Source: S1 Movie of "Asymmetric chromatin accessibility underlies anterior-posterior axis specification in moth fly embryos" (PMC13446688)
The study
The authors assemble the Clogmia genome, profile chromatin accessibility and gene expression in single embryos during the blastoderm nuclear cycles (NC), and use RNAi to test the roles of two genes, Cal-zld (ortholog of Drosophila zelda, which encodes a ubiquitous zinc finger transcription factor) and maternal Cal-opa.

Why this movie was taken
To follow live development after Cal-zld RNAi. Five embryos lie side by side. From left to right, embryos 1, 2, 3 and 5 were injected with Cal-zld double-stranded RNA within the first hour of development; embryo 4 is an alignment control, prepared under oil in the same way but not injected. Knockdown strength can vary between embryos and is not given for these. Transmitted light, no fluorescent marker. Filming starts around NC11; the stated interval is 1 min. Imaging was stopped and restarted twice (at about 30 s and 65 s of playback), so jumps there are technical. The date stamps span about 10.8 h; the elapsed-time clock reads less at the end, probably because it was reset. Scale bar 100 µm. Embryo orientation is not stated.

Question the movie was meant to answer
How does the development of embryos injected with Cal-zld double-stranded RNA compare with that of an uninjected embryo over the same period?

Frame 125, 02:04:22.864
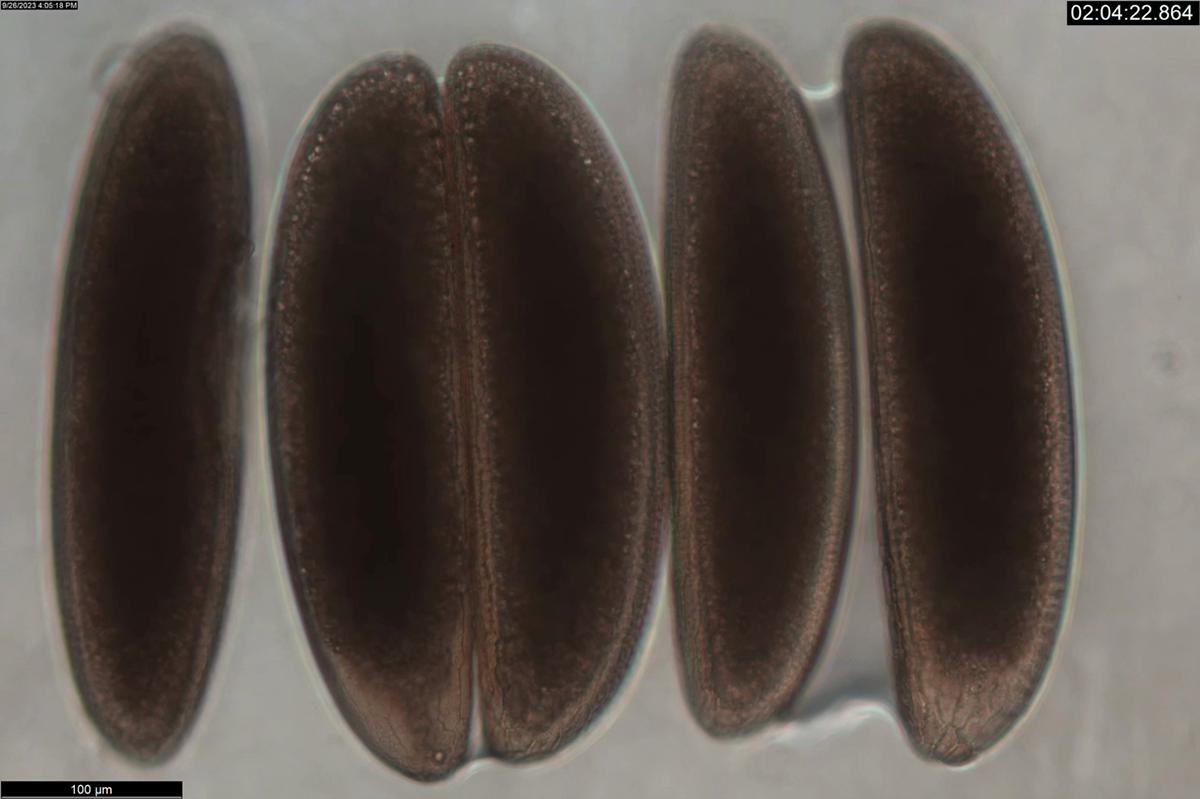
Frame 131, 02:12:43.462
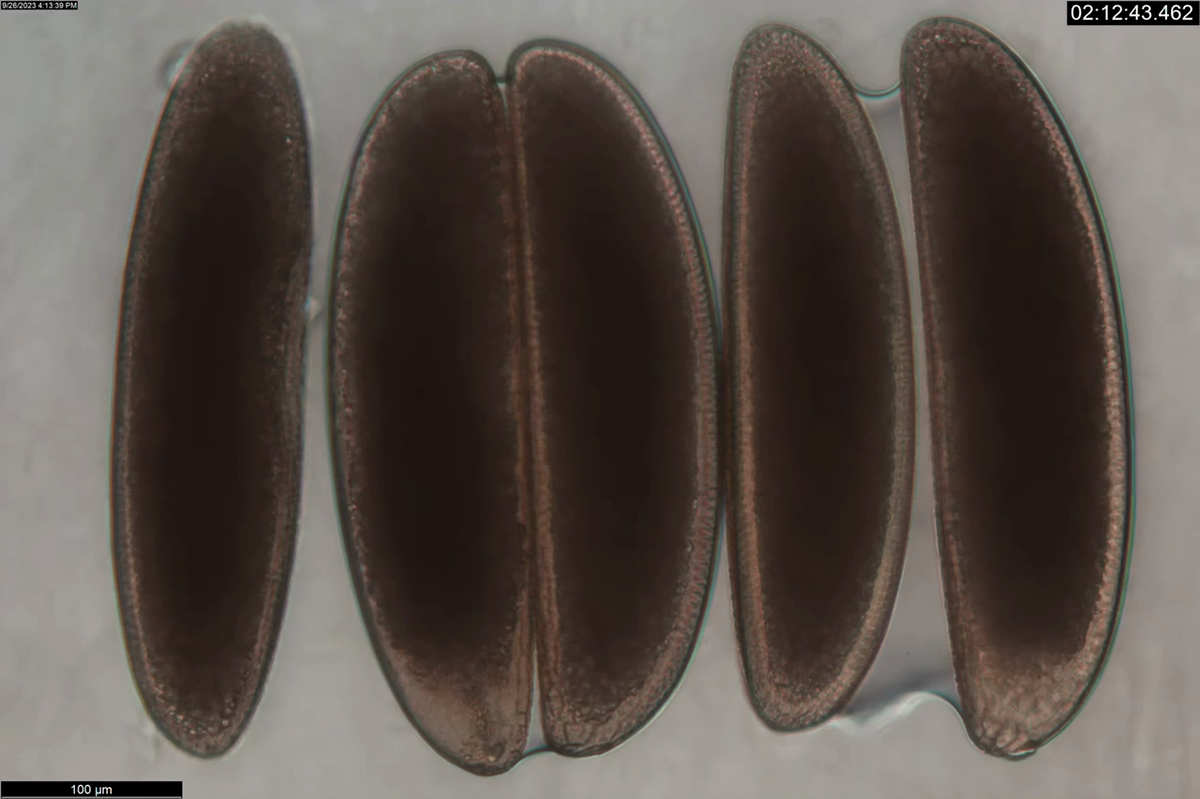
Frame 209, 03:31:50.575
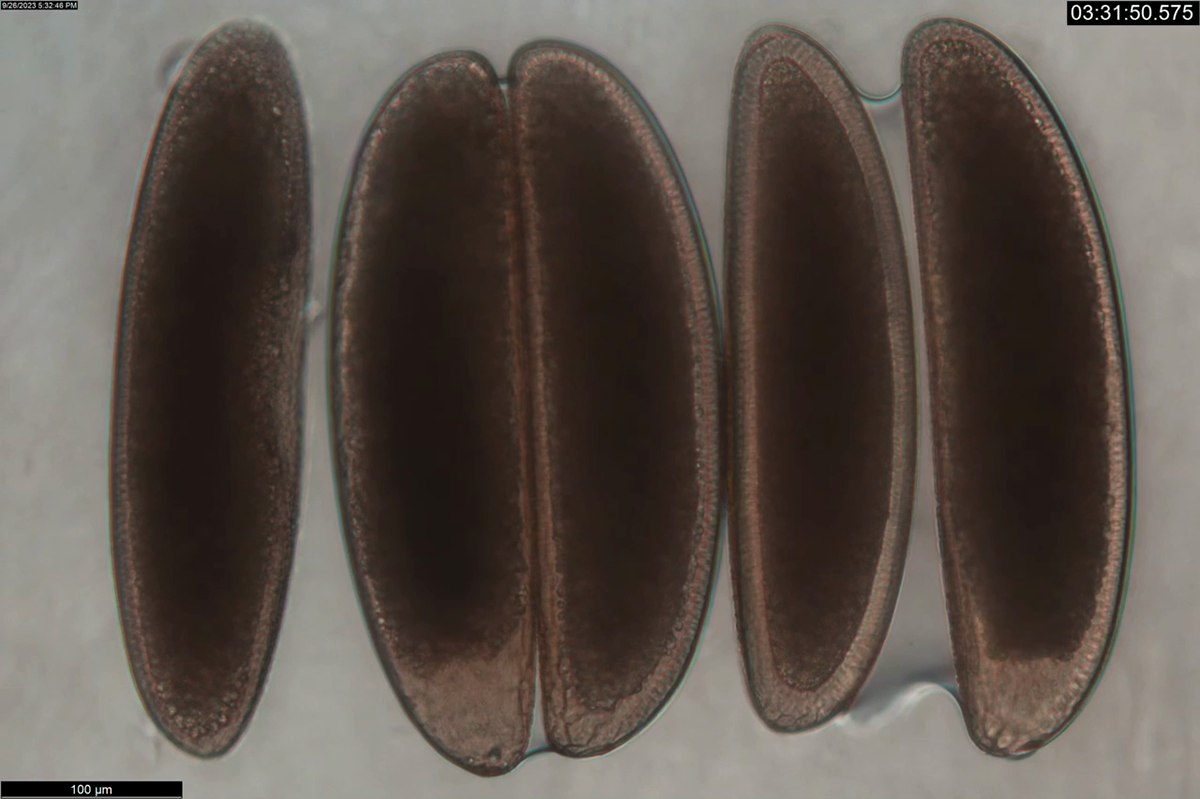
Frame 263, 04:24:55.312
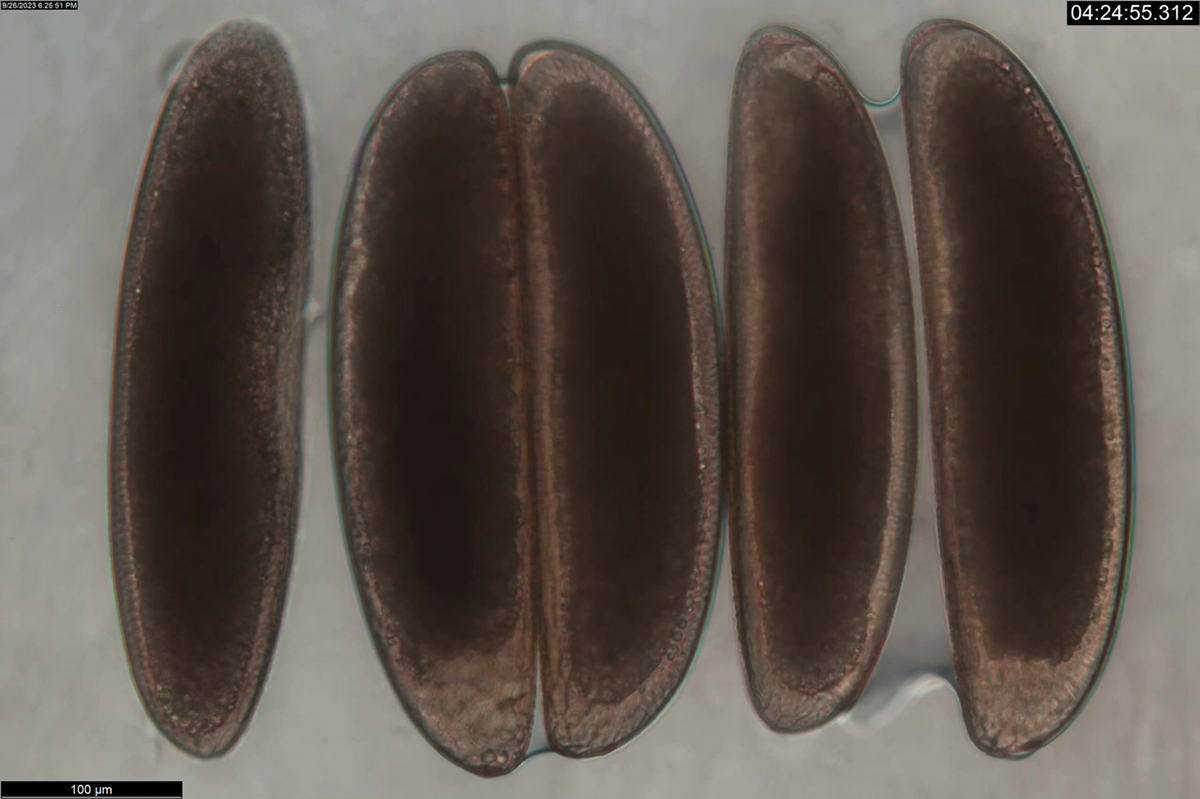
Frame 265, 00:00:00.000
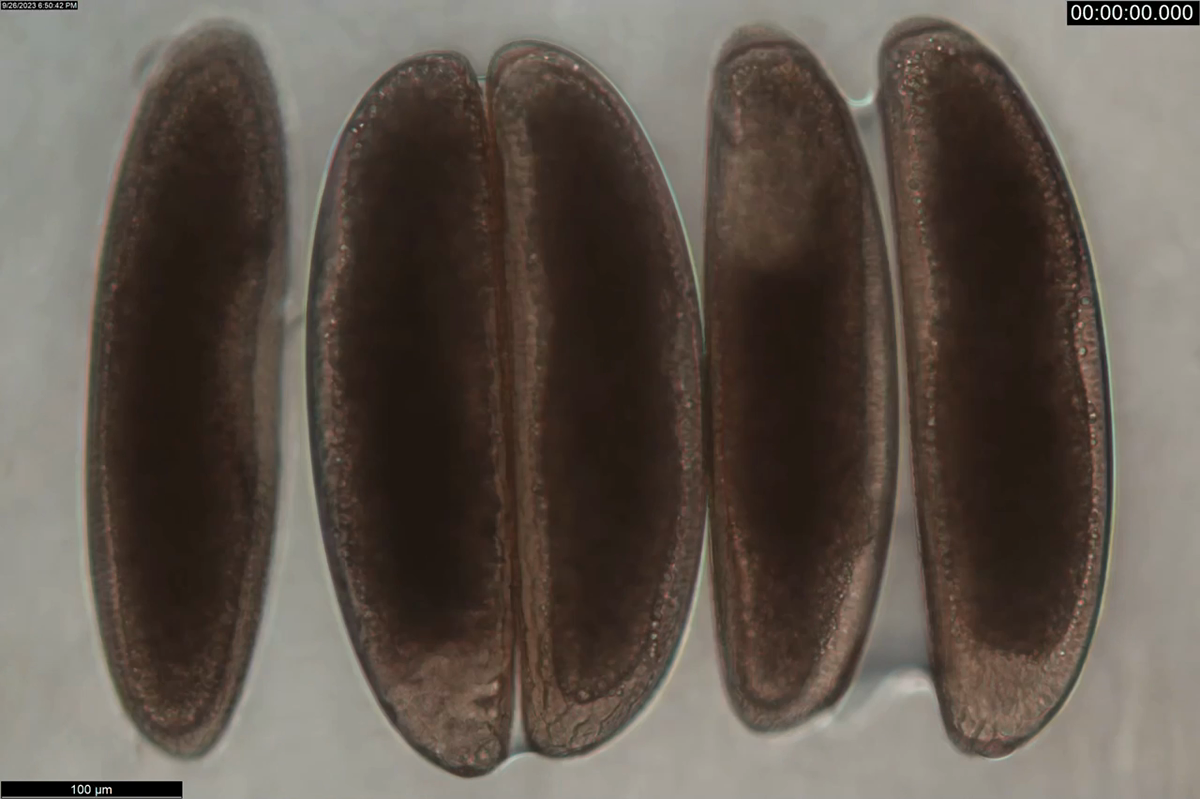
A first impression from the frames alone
A late division-like wave makes embryo 5's units finer by about one doubling but leaves them coarser than the control's. The notes measure nearly 8 µm before and about 5.7 µm after the wave. The linear ratio of about 1.4 is what one doubling of units per area predicts, so this supports a real division round rather than a focus effect. If embryo 5 were only one cycle behind, it should end near the control's 4.6 µm, yet it stays coarser, about two thirds of the control's density. Inference: it may have lost nuclei and then added a division because its nuclear density was too low. In Drosophila the ratio of nuclei to cytoplasm is known to set the number of blastoderm divisions. Different focal depth or curvature could bias the spacing.

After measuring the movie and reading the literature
A late division-like wave stops halfway along one embryo
In one of five moth fly embryos, injected with zelda double-stranded RNA, a late division-like wave was seen only in the lower half of the visible surface layer, while the upper half showed no matching wave; whether this is one division more, less or simply later there cannot be told without labelled nuclei.

The cause of this pattern is untested: nuclei are unlabelled, there is no mock-injected embryo, and one of five embryos shows it.

Before gastrulation, fly nuclei divide in waves across a shared cytoplasm. In transmitted light each wave appears as loss and return of the cortical units. The first reader saw a late wave in embryo 5 and read it as a doubling that left the embryo coarser than the control.

The wave is real. Straightened strips of the outer cortex show coarse units until about frame 157, a smooth band climbing from the lower end, and finer units by 195. Register is stable and the adjacent control shows no wave then.

It is not a wave of the whole embryo. It occupies about 195-320 µm from the top of the trace; above that, unit tracks look unbroken to about frame 223, and the inner edge agrees, though its upper part is noisy. Earlier waves, at about 50 and 98-113, reached all three regions measured. Embryo 2's late wave spans its traced length. Spacing falls from 7.6 to 5.4 µm in the lowest window, less just above, and not consistently higher up. A doubling is supported only in the lowest window.

The coarse end state is not special. Injected embryos 1 and 3 end at 4.4-5.8 µm, and in the lowest window the control is itself no finer than embryo 5.

The proposed density rule has mixed evidence. At frames 133-149 the part that later changes is the coarser one, but before the refocus, at 111-123, the order is reversed. A 42-frame correlation failed to confirm persistence in the upper part.

Cycle number is open. The interval of about 65 min resembles an ordinary NC13, so the lower part may be making the usual last division that the upper part skipped or made earlier. Yet embryo 5 begins gastrulation movements close to embryo 3, whose last wave was at 108, which would make the late wave additional.

Partial divisions are known in Drosophila shkl embryos, and one-pole RNAi can leave zones in different cycles. Local injection damage is at least as good a cause as Cal-zld loss: the lower end looks abnormally clear, and only a quarter to a half of injected embryos were knocked down in the paper's own assays.

The paper's searched text does not report this. I rate it a new case of a known kind. Labelled nuclei in Cal-zld-, DsRed- and uninjected embryos would decide it.

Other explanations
1) The lower part makes the ordinary last division and the upper skipped it or made it earlier. For: the roughly 65 min from 98 to about 165 matches the control's 33-97 and embryo 3's 40-108, and NC13 is 73 min. The upper spacing falls from 9.0 to 5.8 µm across the restart, so a division then cannot be wholly excluded. Against an earlier one: a wave crossed the upper part at about 98-113, so another by 131 would be very short; focus also changed at the restart. Against simple lateness of the whole embryo: embryo 5's gastrulation movements follow the control's by only some 25-35 frames, close to embryo 3 (by eye). 0.4.
2) Injection damage or poor arrival of nuclei near the lower end. For: abnormally clear lower ends in embryos 2 and 5; unspecific injection mortality is admitted in the paper. Injection site unknown. 0.45 as upstream cause, compatible with 1 or with density.
3) Uneven RNA interference. For: one-pole RNAi made zones arrested in cycles 12-14 in Drosophila, other target genes. No direct evidence. 0.15.
4) Focus or tissue movement. Against: stable register and steady adjacent control. 0.07 for the lower wave; higher (about 0.25) for missing a wave in the upper part, where contrast and geometry differ.
5) Nuclear fallout (the first reader's idea): untested, not resolvable here. These are not exclusive and do not sum to 1.

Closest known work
Nearest, opened (passages): PMC12678481, Drosophila shkl embryos with uneven density make frequent partial extra divisions in the low-density posterior, crediting Hayden et al 2022 (not opened). Same: division wave in one part of a syncytium. Different: labelled nuclei, genetic cause, replicates, Drosophila. Left as new: one unlabelled Clogmia example. PMC7608951 (passages): one-pole RNAi leaves zones in cycles 12-14, with no evident local N/C influence; contrasts with Lu et al. PMC3883683 (passages): Clogmia has 14 cycles and variable timing; no partial wave in the passages read. PMC5374399 (only abstract text returned): over threefold density variation in maternal-haploid Drosophila. Not opened, abstract only: PMC9259616 (cricket cycle length and density), PMC3813724 (mitotic wavefronts).

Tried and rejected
Whole-embryo doubling: rejected; no consistent refinement above 165 µm. Density gradient before the wave: not stable, reversed before the refocus. FFT dominant period: jumpy, replaced by peak counting and averaged autocorrelation. 42-frame correlation: did not separate from null (mean 0.47, 95% 0.68-0.71), neither supports nor refutes upper persistence. Texture-energy map: supportive at 261-310 µm (0.66-0.76 of median, frames 163-167), weak elsewhere. Not run: the same position-by-time map for earlier waves; their full length rests on kymographs, strips and three-region curves. S2: coarse kymograph only.

